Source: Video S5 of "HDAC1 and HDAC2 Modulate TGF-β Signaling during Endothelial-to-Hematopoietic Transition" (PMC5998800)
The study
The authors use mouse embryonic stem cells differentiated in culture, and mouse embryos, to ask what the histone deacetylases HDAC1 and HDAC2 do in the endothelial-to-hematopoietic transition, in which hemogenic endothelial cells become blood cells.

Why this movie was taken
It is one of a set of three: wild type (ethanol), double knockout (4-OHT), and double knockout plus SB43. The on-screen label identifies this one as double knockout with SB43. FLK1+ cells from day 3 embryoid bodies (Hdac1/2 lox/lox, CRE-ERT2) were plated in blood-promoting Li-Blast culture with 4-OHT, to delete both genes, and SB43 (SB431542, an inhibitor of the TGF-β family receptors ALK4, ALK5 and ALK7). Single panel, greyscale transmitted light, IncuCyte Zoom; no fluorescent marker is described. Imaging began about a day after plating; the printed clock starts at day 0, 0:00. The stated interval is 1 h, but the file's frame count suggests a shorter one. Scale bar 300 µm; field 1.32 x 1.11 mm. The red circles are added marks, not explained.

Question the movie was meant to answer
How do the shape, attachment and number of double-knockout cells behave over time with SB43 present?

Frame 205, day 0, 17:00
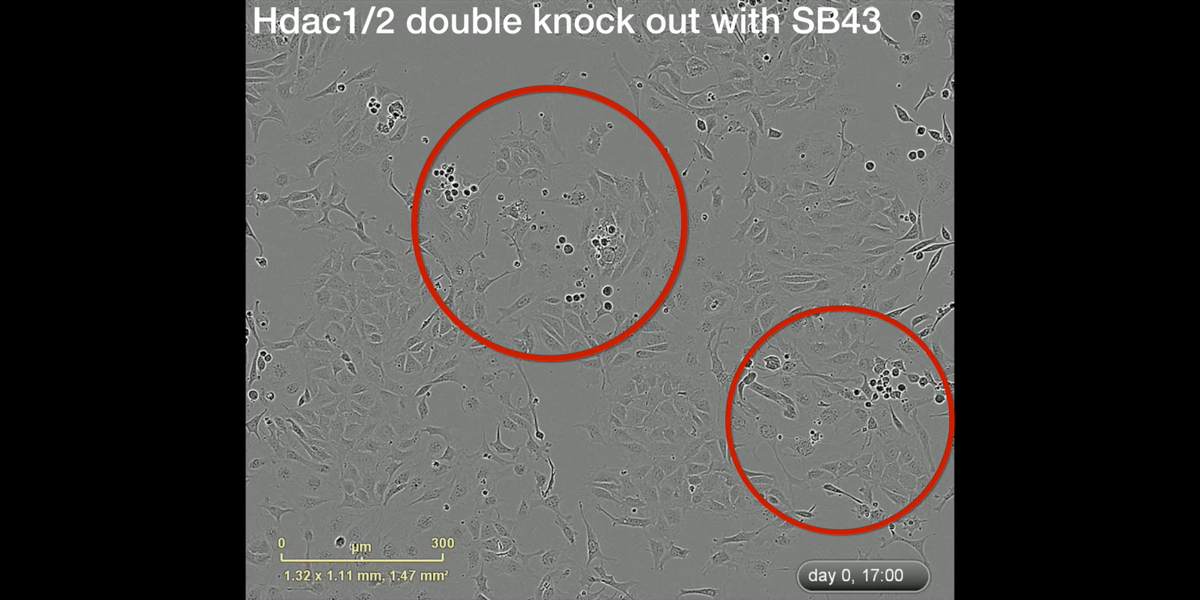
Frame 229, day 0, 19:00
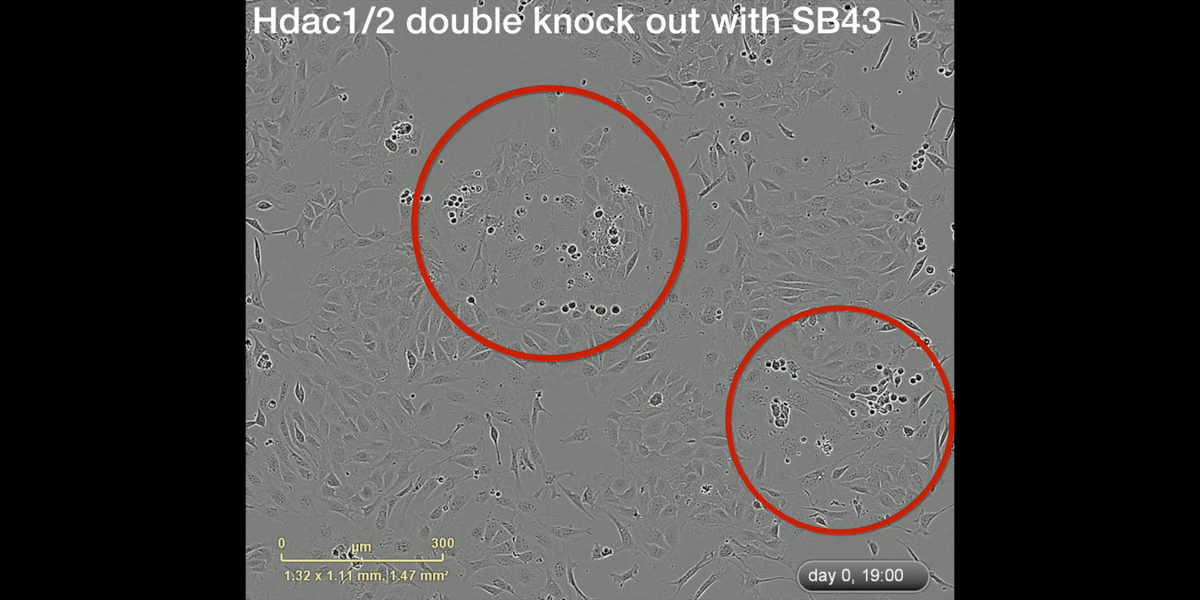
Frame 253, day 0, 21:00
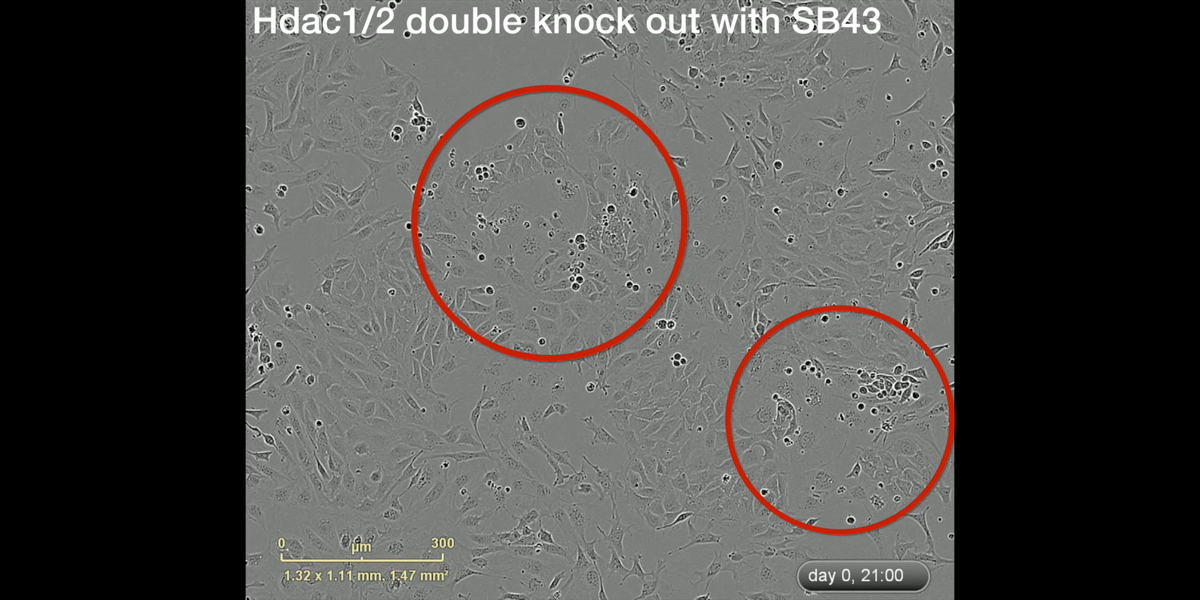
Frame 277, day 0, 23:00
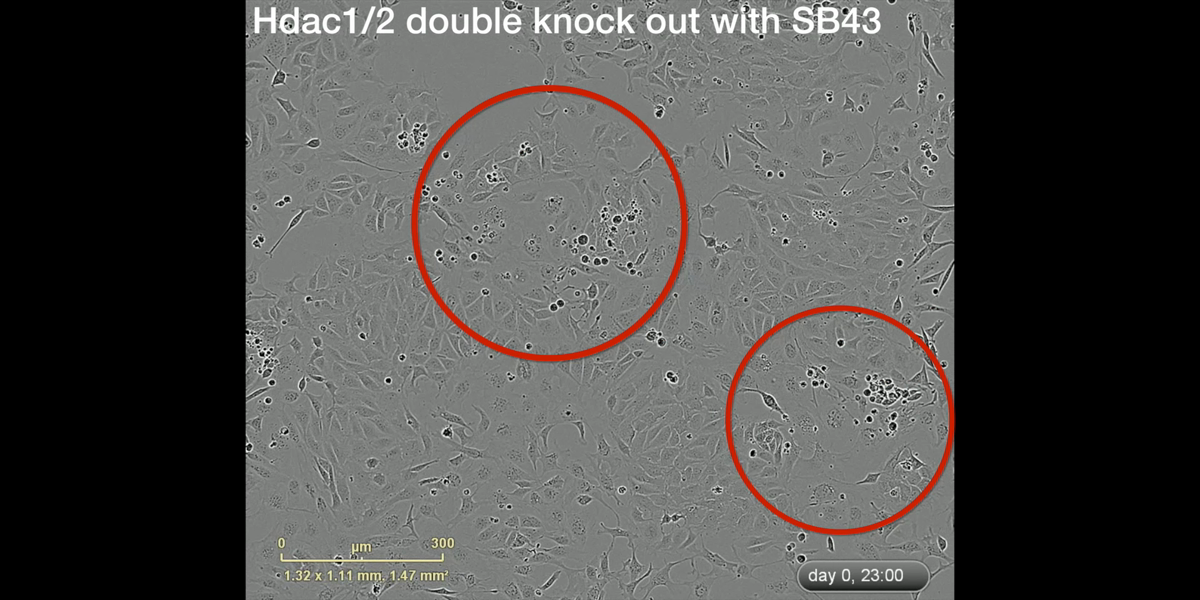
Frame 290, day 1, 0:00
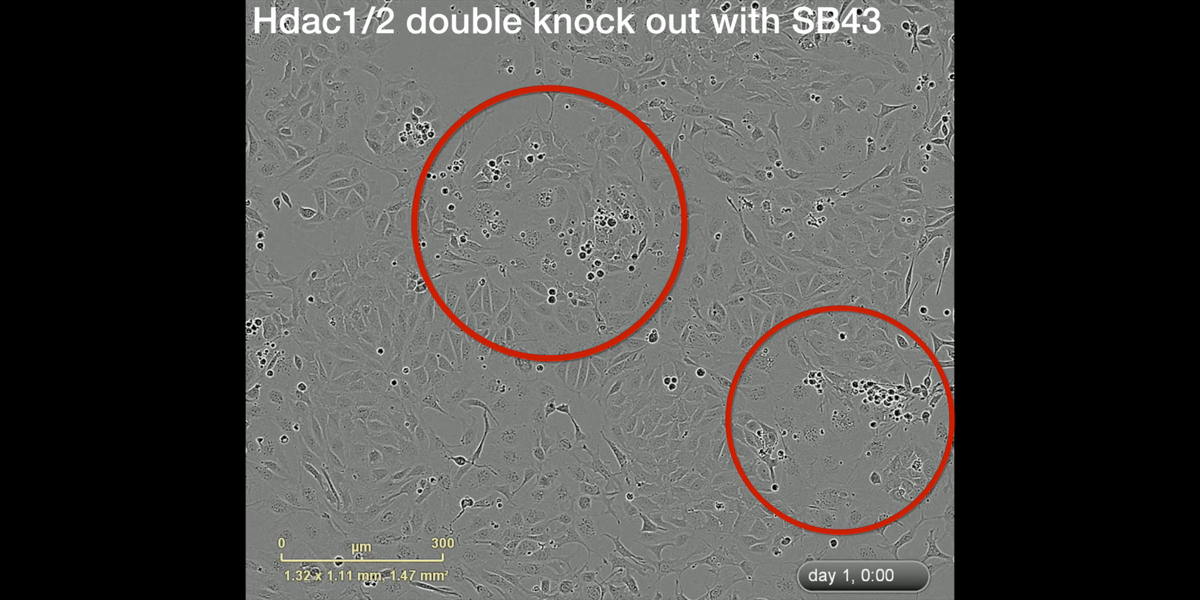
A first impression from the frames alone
Flat cells form radial palisades around the sparse territories that hold the round-cell groups. Seen: as the sheet closes, narrow wedge-shaped cells line up side by side around the upper margin of the smaller circle, clearest from about 23:00, and similar cells point toward the interior from the lower part of the larger circle. The interiors keep fewer, broader cells beneath or beside the round groups. Known: cells at a closing gap often orient toward it. Inference: this may be ordinary gap closure, or round cells and their flat neighbours may locally resist invasion, attract endothelial cells or pull on the sheet. The drawn circles may bias the eye.

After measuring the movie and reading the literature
Parallel flat cells do not encircle round-cell groups
Short rows of wedge-shaped flat cells do appear near the drawn circles, but similar rows form across the whole filling cell sheet and in the other two movies checked, and measured cell directions do not point towards the groups of round, blood-like cells.

First, what could not be tested: whether round cells pull on or repel flat cells needs tracks, forces or markers, and the double-knockout movie has too few round groups (3 cluster-frames) to be a control. The tests that could be run came out against the claim.

The claim is that, as the sheet closes, flat cells form radial palisades round the sparse areas holding round-cell groups. If so, cell axes should point at those groups more than at arbitrary places.

Rows of wedge cells are real. One lies above and upper-left of the smaller circle from about 23 h and moves inward; fans lie in the lower larger circle. The file is 32 hourly images, each held about 12 frames.

They form a ring round 0 of 2 circles. With circles and round cells masked, alignment to either centre stays near the field's random spread, and one flank of the larger circle is tangential. Individual cell borders, a measure that recovers a planted fan, give about zero for the named arcs late on (0.01 and -0.03). Chosen by eye, the small upper-left row peaks at 0.37, matched by 10% of random sectors, and loses alignment by 355-367; the lower fan is near zero late, though it was 0.48 at frame 151 on seven segments.

Nor are round cells the organising centre. Around 45 cluster-frames here and 54 in wild type, axes are random or slightly tangential; a single double-knockout bin is positive (+0.24, 30 segments). Parallel rows exceed shuffled orientations in 8 of 8 images here and 6 of 8 in each other movie, but involve 6.2% of borders near round groups and 9.0% farther away. At frame 295 alone among the eight images the circle zones were clearly richer. Gap edges show no average edge-normal order, though the gap masks are crude.

One part survives weakly. The small circle was dense at 8-18 h and ends with few narrow-cell borders (percentile 2), so it was not a gap left open. Border density is below the median round 15 of 22 cluster-images here and 20 of 27 in wild type, from few groups and with a mask that biases it low.

The best explanation, inferred, is local parallel packing in a filling sheet, with perhaps local closure at one row. The paper reports restored budding without expansion; Figures 1, 3, 6, 7 and S5 show no orientation data. The nearest opened paper, PMC8478414, shows boundary alignment without blood cells. Nothing general is left as new.

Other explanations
1) Local closure of a gap, cells pointing into it: about 12%, for the one small-circle row only. For: it advances inward; individual gaps without round cells can be strongly edge-normal (max 0.66, 1 of 10 gap-frames >0.3; with round cells 0 of 17). Against: on average segments near gaps are not edge-normal (-0.07 with round cells, permutation sd 0.013; -0.02 without, sd 0.040). The measure does see planted radial borders (0.90 all, 0.45 half, 0.19 none planted at that site; n=28), but the real gap masks are crude and partly follow cell outlines, so the slight tangential sign is not read as biology.
2) Round cells attract, pull on or repel flat neighbours: about 5%. For: line density near clusters is below the median in 15/22 and 20/27 cluster-images, and the small circle thins. Against: alignment to 45 cluster-frames is -0.09, -0.02, -0.10 at 25-60, 60-100, 100-140 px; wild type (54) -0.14, -0.08, -0.03. In the double knockout one bin is +0.24 (60-100 px, 30 segments, null -0.05, sd 0.14), the only value in the claim's direction, from 3 cluster-frames. Sparse tiles with round cells filled at least as much (late texture 0.184 v 0.124; 4 v 71 tiles, p=0.08).
3) Circle line or compression artefact as whole explanation: about 3%. The rows are cells that move between hours, though the line may create the impression of a ring.

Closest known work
Nearest opened: PMC8478414 (passages), rat embryonic fibroblasts on printed circles align radially at the boundary over 48 h, not by migrating to or from the centre; its abstract also states that motile monolayers establish orientational order. Same: adherent cells side by side without blood cells. Differs: printed outer border, fibroblasts, a true ring. Left as new: nothing general; only that such rows occur in this mouse stem-cell blood culture.
PMC7954790 (passages): fresh closed epithelial gaps have lower cell density and larger leader cells. Same: broad, sparse cells. Differs: designed gaps, epithelium; no orientation result in the passages read.
PMC6105311 (passages): about five, falling to three, endothelial neighbours contact an emerging blood cell in zebrafish. Differs: single-cell scale, no palisade.
PMC11459176 (abstract only): model of local nematic order in near-confluent monolayers.
PMC4309897 (abstract only): forces at epithelial gap edges.

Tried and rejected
Whole-ring and sector structure-tensor indices: no radial excess, but bright spindle cells dominate, so border segments were used. The planted-fan check in a check was cut off in the printout; a check's worked but was idealised. First gap test followed the drawn circles; repeated with coarser gaps and a planted control. Single-shuffle row counts replaced by 100 shuffles. Tile test had 4 round-cell tiles. The round-cell detector undercounts tight groups of small cells. Cannot be run: circle-free originals, traction, lineage markers. Not done: single-cell tracking; mmc3, mmc4.

